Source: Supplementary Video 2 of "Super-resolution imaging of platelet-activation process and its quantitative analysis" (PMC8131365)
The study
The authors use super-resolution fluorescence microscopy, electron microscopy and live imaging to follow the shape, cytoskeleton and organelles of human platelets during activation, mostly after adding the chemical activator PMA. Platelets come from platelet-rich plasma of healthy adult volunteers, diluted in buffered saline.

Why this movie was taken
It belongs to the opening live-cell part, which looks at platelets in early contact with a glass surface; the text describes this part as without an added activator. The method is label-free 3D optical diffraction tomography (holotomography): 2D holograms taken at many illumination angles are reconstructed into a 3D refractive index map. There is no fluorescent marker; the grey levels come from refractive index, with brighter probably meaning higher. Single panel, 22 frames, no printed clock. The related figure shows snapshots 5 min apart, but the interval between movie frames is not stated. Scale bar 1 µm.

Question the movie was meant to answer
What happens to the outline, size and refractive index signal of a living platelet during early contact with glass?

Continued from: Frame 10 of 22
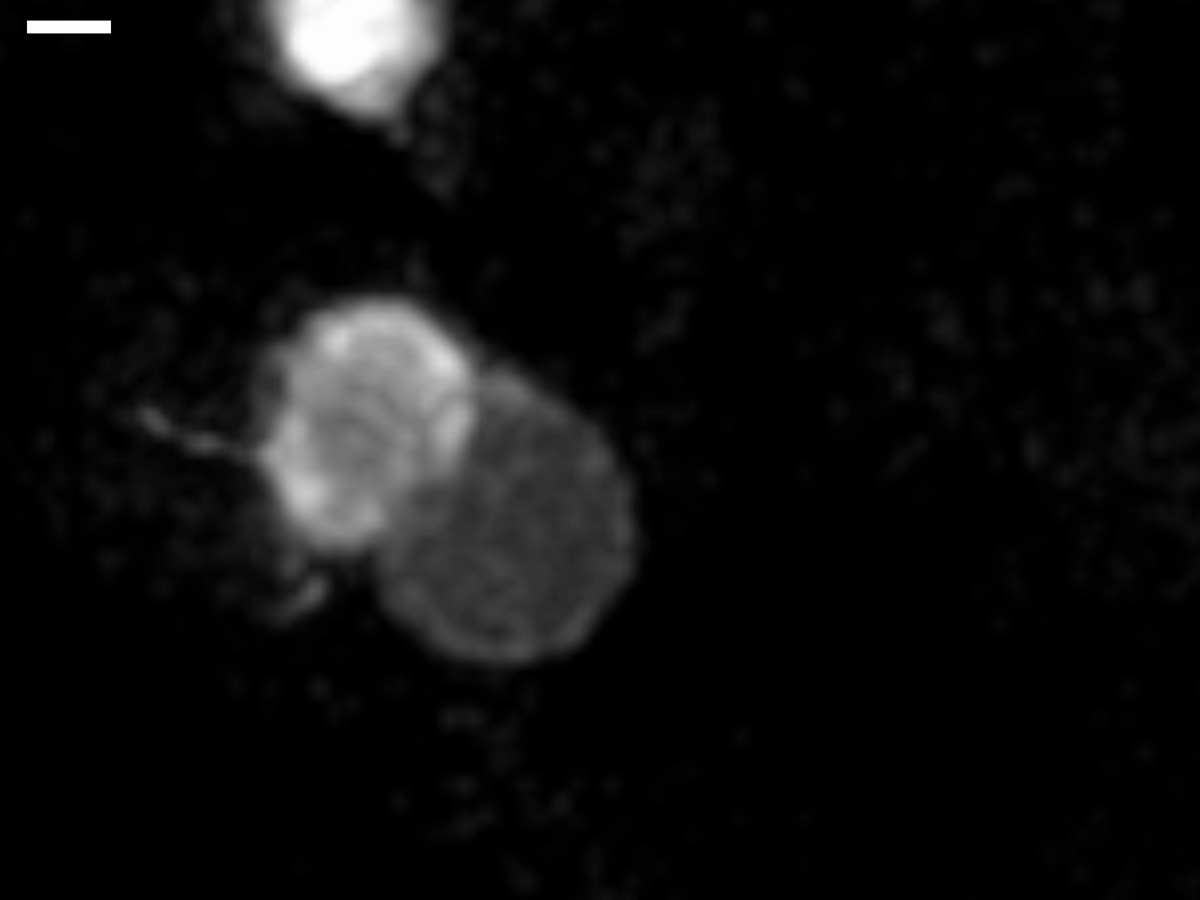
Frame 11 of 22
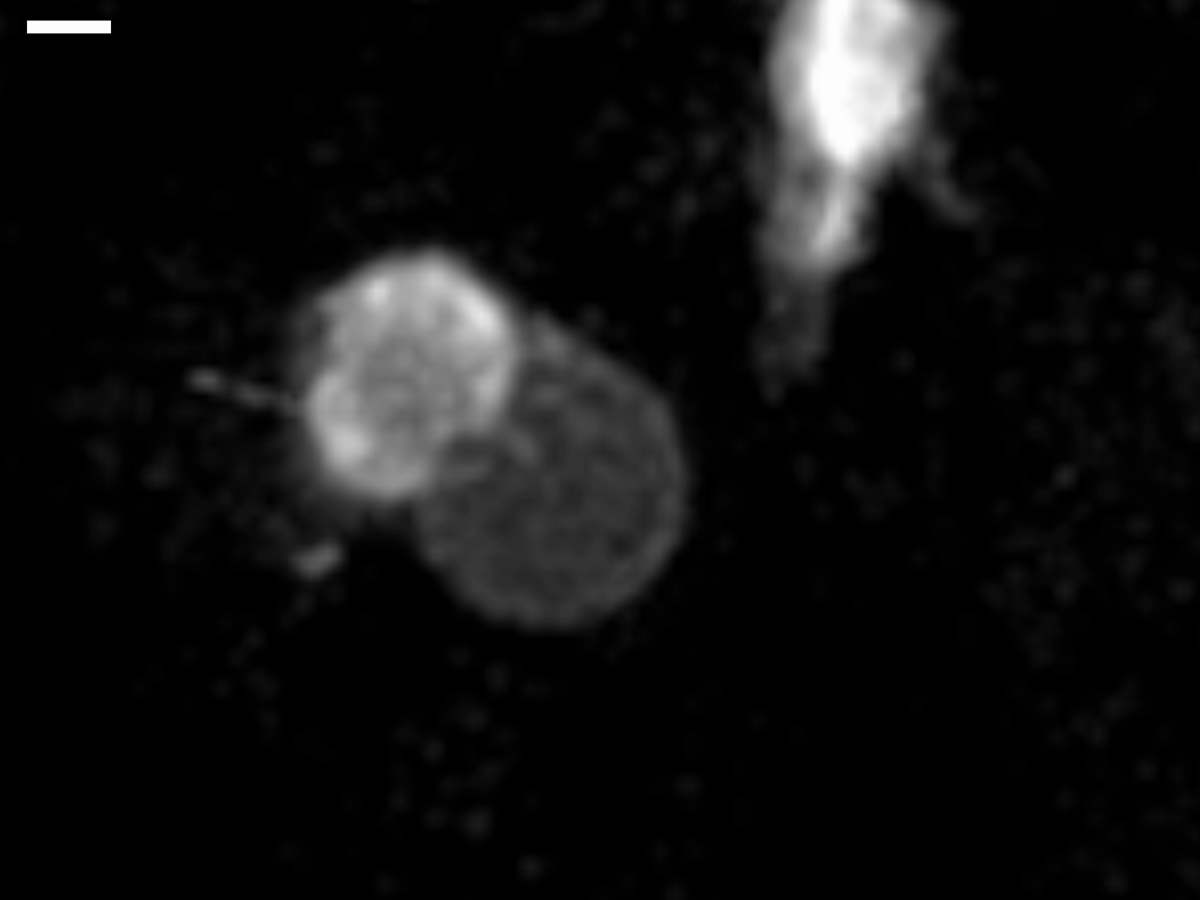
The balloon keeps yielding, now partly at the body's expense. It widens from about 3.2 to 3.4 µm and its interior refractive index signal falls by about 6%, so water entry probably continues, though the step is close to the measurement limit. The clearer change is at the junction: the dense body has a notch where it faces the balloon, with one or two faint strands just inside the dilute compartment. Membrane may be peeling from remaining cortex, leaving cytoskeletal or internal membrane remnants behind; a slight tilt or focus change could also reveal them. The bud has not bulged out again, but its denser patch stays at the shoulder, which suggests that the swelling absorbed its membrane and not its contents.

The body's peripheral dense band persists. The filopodium is fainter and shortens from about 1.5 to 1.3 µm, perhaps beginning to retract. The shift of about 0.7 µm is again shared by a cell in the companion movie, so the platelet stays in place. The neighbour, if the same cell, has moved roughly 6 µm and looks streaked, consistent with an unattached cell moving during acquisition, without visible contact.

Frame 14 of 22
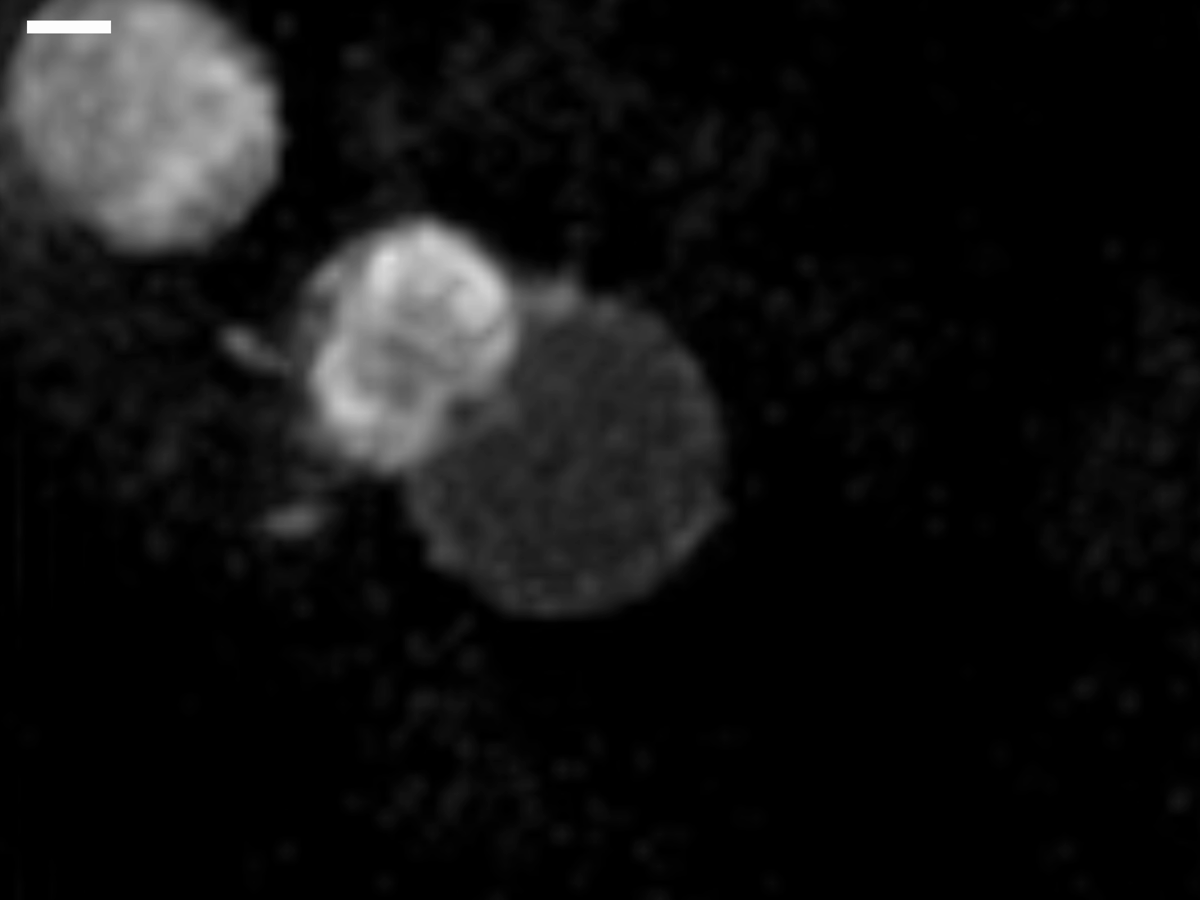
The balloon swells steadily: since frame 11 it has widened from about 3.4 to 3.9 µm, about 1.5 times the volume if spherical, as its interior refractive index signal fell by about a quarter. Salt and water probably still enter, and the flattened shoulder has rounded out as if the last cortical restraint there gave way. The rim is thin but unbroken, with a small dense knot at the junction, most likely what remains of the bud or its cortex.

The dense body keeps its length but becomes more lobed: its notch facing the balloon deepened, and dense ridges now separate dimmer pockets. Its cytoskeleton and contents may be coarsening or pulling together, though tilt could contribute.

The filopodium shortens step by step to a stub under 1 µm that ends in a brighter bead, without changing its angle. That is what retraction of an actin-cored process would look like; tilting out of the plane is less likely because the tip bead stays in focus. The particle moves about but stays near the same flank, favouring a tether. A rounded neighbour, probably another platelet, has arrived roughly 1 µm away without visible contact or a balloon.

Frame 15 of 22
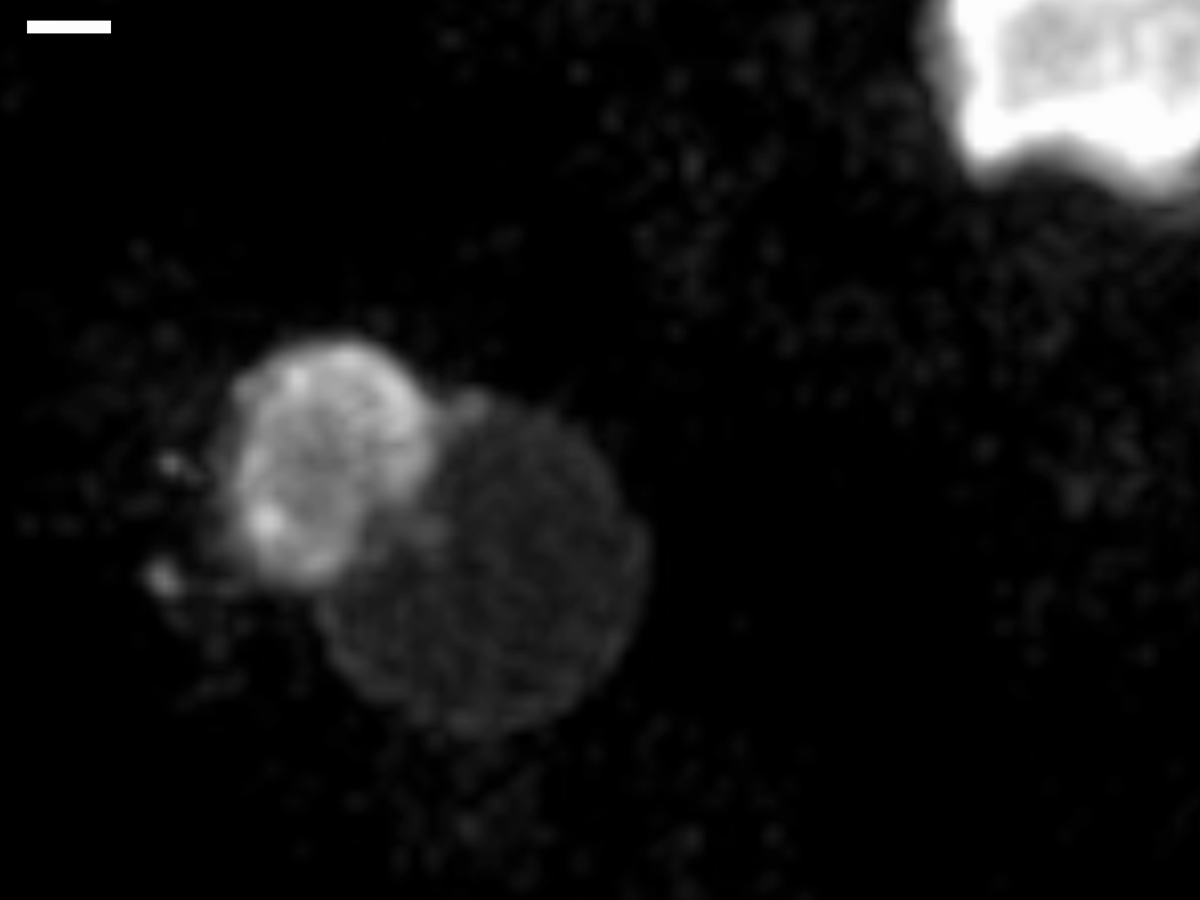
The balloon is still enlarging, but by little in this step: it reaches just under 4.0 µm, roughly 5% more volume if spherical, which is close to the measurement limit. Its interior refractive index signal falls by about a fifth, more than that growth alone would dilute it, so part of the fall is probably a change of focus; the body dims slightly too. The rim is fainter but follows a continuous outline, with no visible rupture.

The dense body keeps nearly the same outline but looks dimmer and smoother. The ridges and pockets have given way to an even centre, a dense arc and one compact spot, which weakens my suggestion of progressive coarsening; tilt or focus probably shaped that pattern. Contents may also be thinning, but release is not shown. The notch facing the balloon persists with a faint patch just beyond it, perhaps a cortical or membrane remnant, and the junction knot remains.

The filopodium draws in further, its tip bead now about 0.65 µm from the body. The 1.7 µm shift is field motion shared by a cell in the companion movie. The particle moves almost 1 µm relative to the body, though a faint strand toward it modestly favours a tether. The rounded neighbour has gone without having visibly adhered, and a very dense cell appears about 6 µm away.

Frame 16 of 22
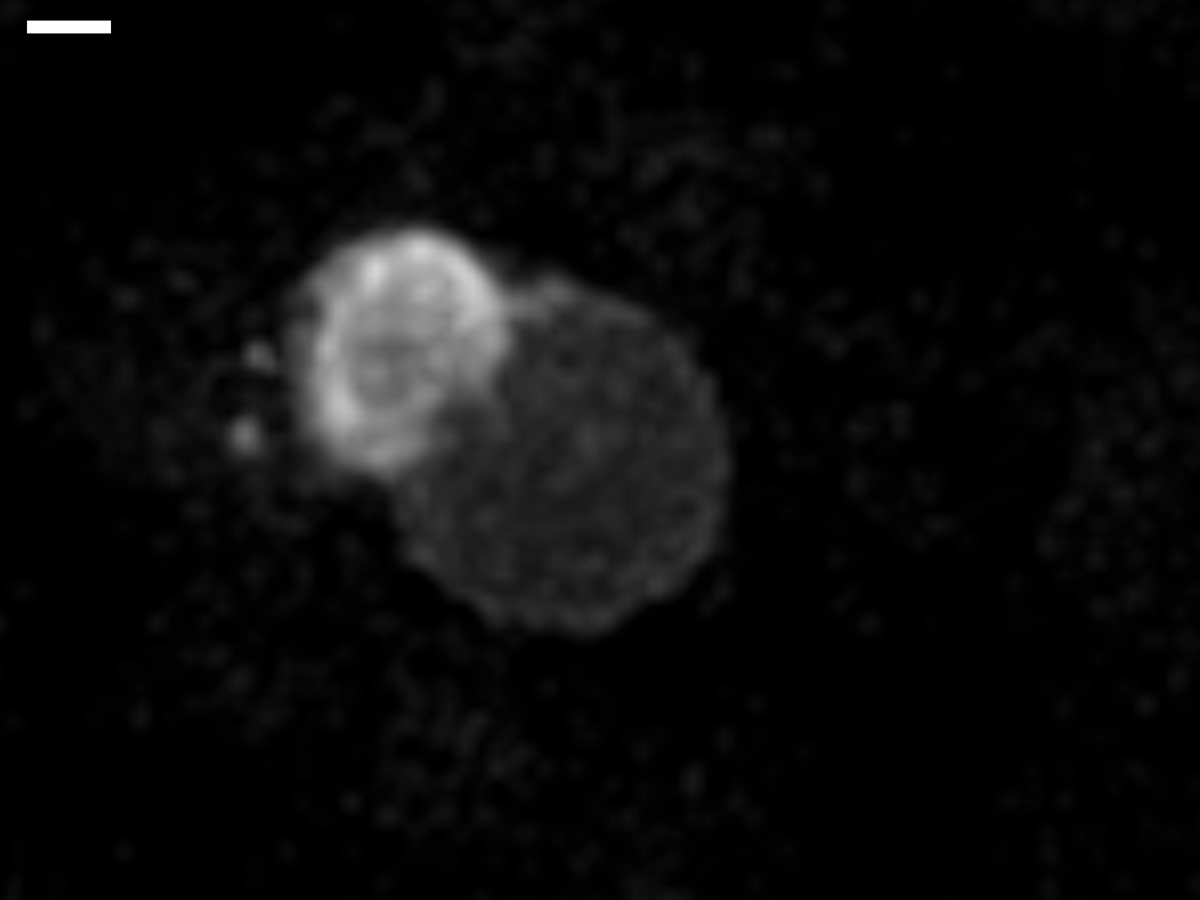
The balloon is still creeping outward, to about 4.0 to 4.1 µm, or some 7–10% more volume if spherical, as much as in the previous step. Its interior refractive index signal is slightly higher than in frame 15, so that sharp fall was partly a focus change and not all dilution. The rim remains continuous, with no visible rupture, and the junction knot persists as a short cap where balloon meets body.

The dense body keeps its size, and its peripheral material again forms a fuller band around a dimmer centre, while the compact spot no longer stands out. Because this pattern comes and goes, focus or tilt probably contributes, and it does not show directed organelle movement. The patch beyond the notch is fainter.

The filopodium is now little more than its tip bead, about 0.5 µm from the body, so retraction continues. Body and balloon shift together by about 1.6 µm without turning, as does a cell in the companion movie, so the platelet keeps its place and orientation on the glass. The larger particle shifts only about 0.4 µm relative to them and its faint strand is no longer visible, leaving a tether unproven. The very dense neighbouring cell has left without visible contact.

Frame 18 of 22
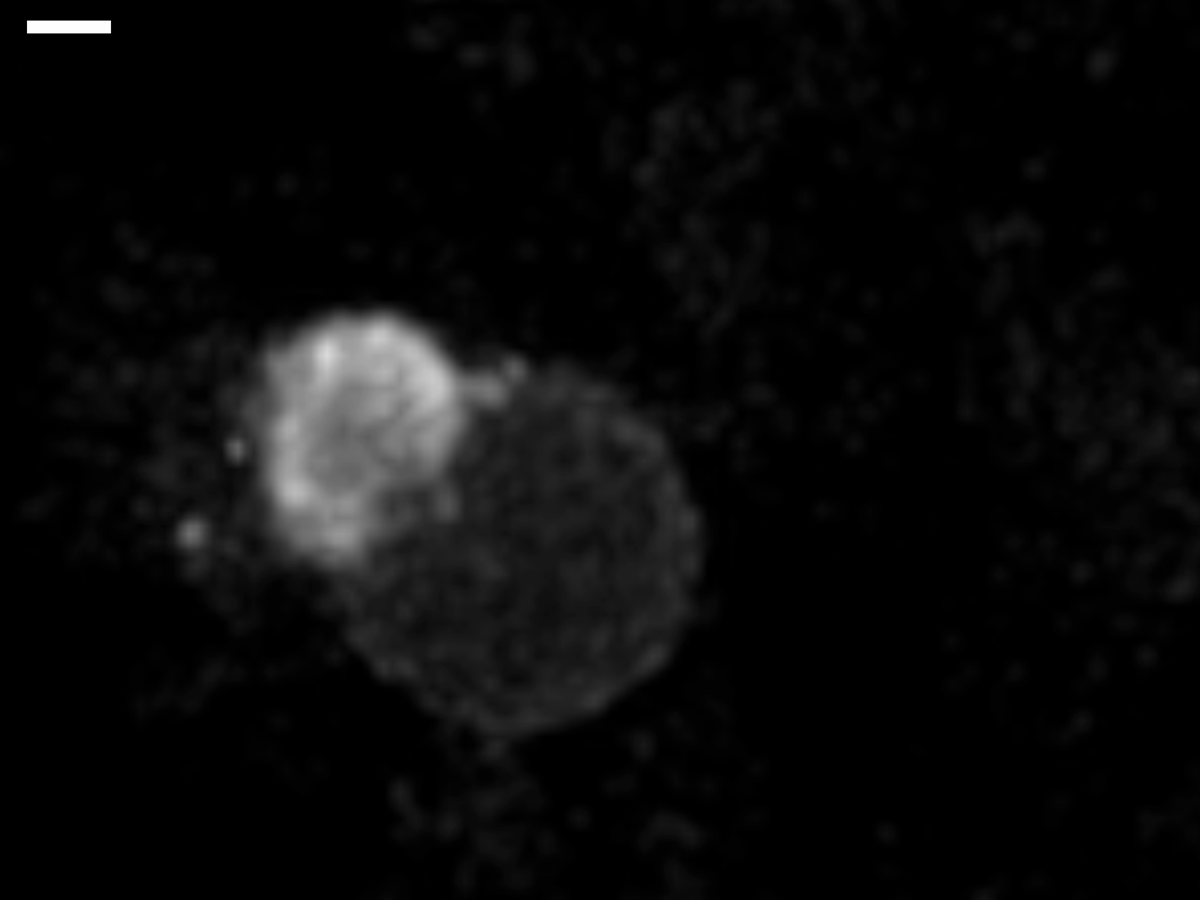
The balloon keeps swelling, from about 4.0 to 4.3 µm, roughly 20–25% more volume if spherical over two steps, while its interior refractive index signal falls again by more than a quarter. Solute and water probably still enter. The rim is fainter, as expected if a thin membrane encloses ever more dilute fluid, but it can be followed around the free side without visible rupture.

The dense body keeps its size and barely contributes to the expansion. At the junction, the knot now stands out as a short stalk ending in a small bead, and a spot beyond the notch is clearer. These may be cortical or membrane remnants left as the balloon membrane pulls away, and partly revealed by its dimming; shedding of a microvesicle is not shown.

The filopodium has almost finished retracting: the smaller dot beside the body is its tip bead, drawn in along the same line to about 0.3 µm from the edge. The larger dot is the separate particle, which stays within about 0.3 µm of its relative place. The 1.1 µm shift is mostly field motion shared by a cell in the companion movie.

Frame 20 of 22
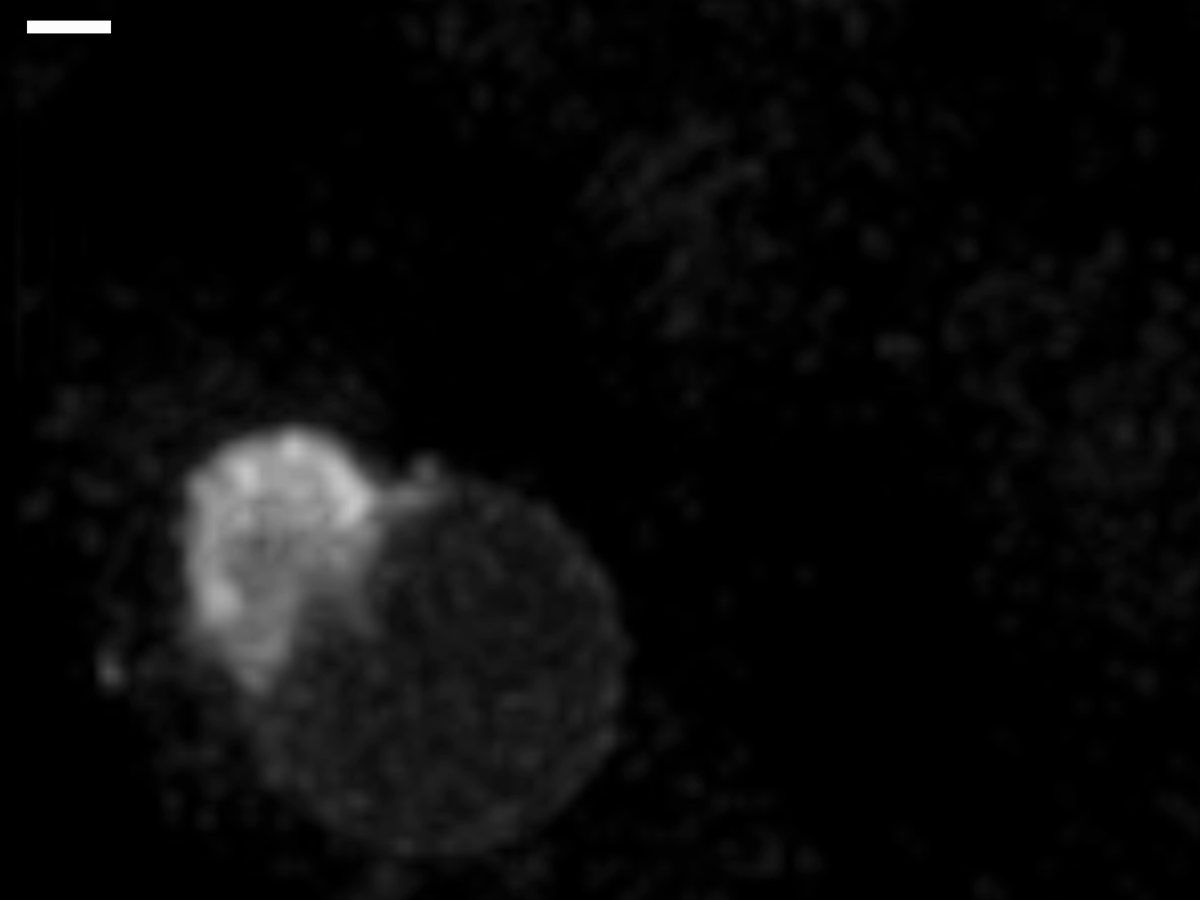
The balloon is still growing at about its usual pace: it goes from about 4.3 to 4.6 µm, some 15–20% more volume if spherical, with little further change in interior refractive index. Water entry probably continues, and the thin rim shows no visible rupture. If volume rises while the signal holds, some dry mass may be entering too, but the signal is now close to background and this is weak evidence.

The clearer change is in the dense body, which is being remodelled where it faces the balloon. Its notch deepens over two successive steps, leaving a tapered lobe on one side and a fainter spur on the other, and its projected area falls slightly, by about 7%. The spot I saw beyond the notch now joins that spur, so it was probably attached cortex or internal membrane rather than a free remnant. The balloon may be pulling on or peeling away this face, though tilt could contribute. The beaded stalk persists without detaching.

The filopodium's tip bead has merged with the body's edge, so the process is fully retracted. The 1.6 µm shift is field motion shared by a cell in the companion movie. The larger particle strays, then returns to within about 0.3 µm of its relative place, modestly favouring a flexible tether.

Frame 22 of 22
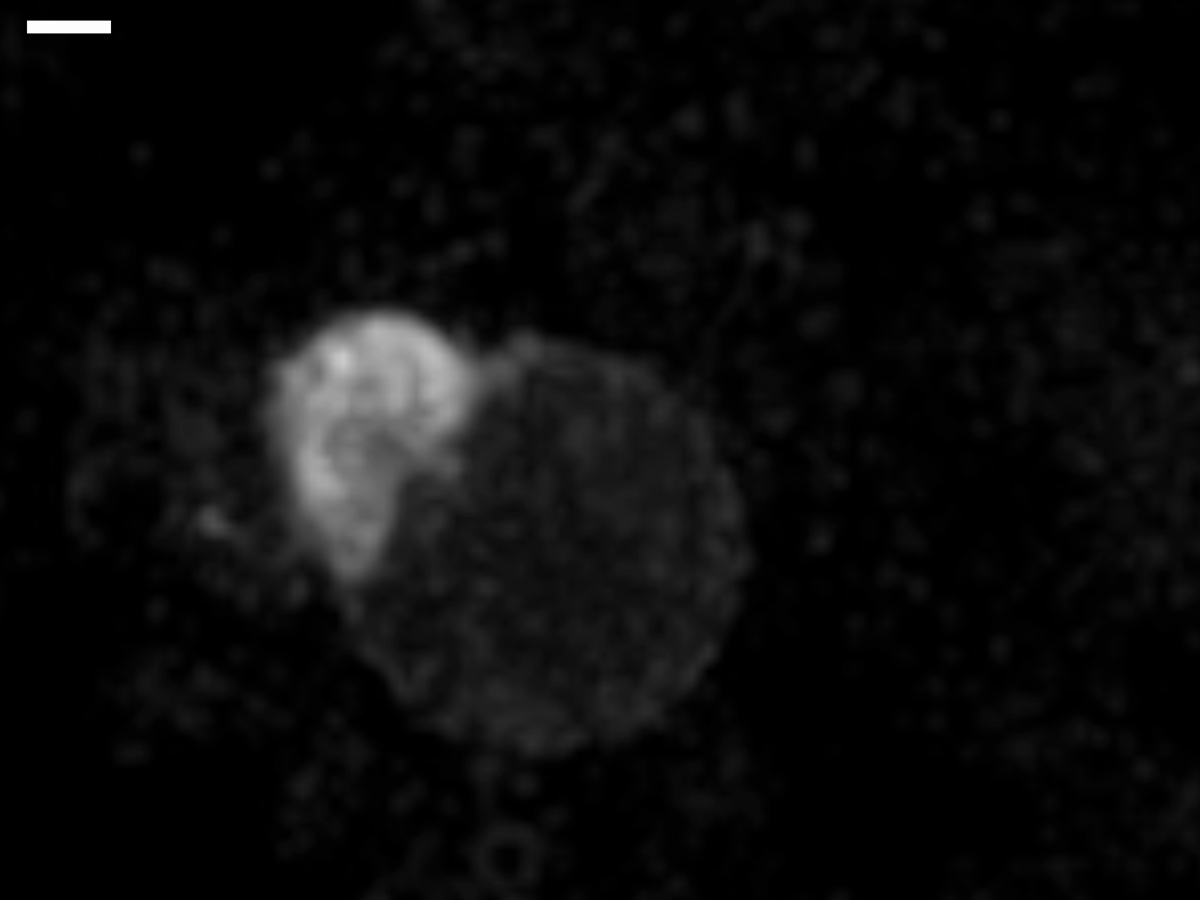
The balloon is still swelling as the movie ends. It widens from about 4.6 to 4.9 µm, roughly 20–25% more volume if spherical, with interior refractive index similar or slightly lower, so salt and water probably still enter. The thin rim shows no visible rupture.

The dense body keeps its length, but its face toward the balloon is now more hollowed: the spur shortens and the notch opens, leaving a hook around a tapered lobe. Attached cortex or internal membrane may be losing its hold and recoiling, though tilt could contribute. The stalk's bead now lies almost flush with the balloon's edge, suggesting membrane being drawn into the swelling, not shed.

Over the movie, the platelet grows by inflating one dilute compartment while a dense body persists and its only filopodium is drawn in, without a spreading lamellipodium. The large frame-to-frame shifts are mostly shared by a cell in the companion movie, and the axis from body to balloon turns by less than 10° after frame 5, so the platelet probably sits firmly on the glass. Calcium entry remains an inference.

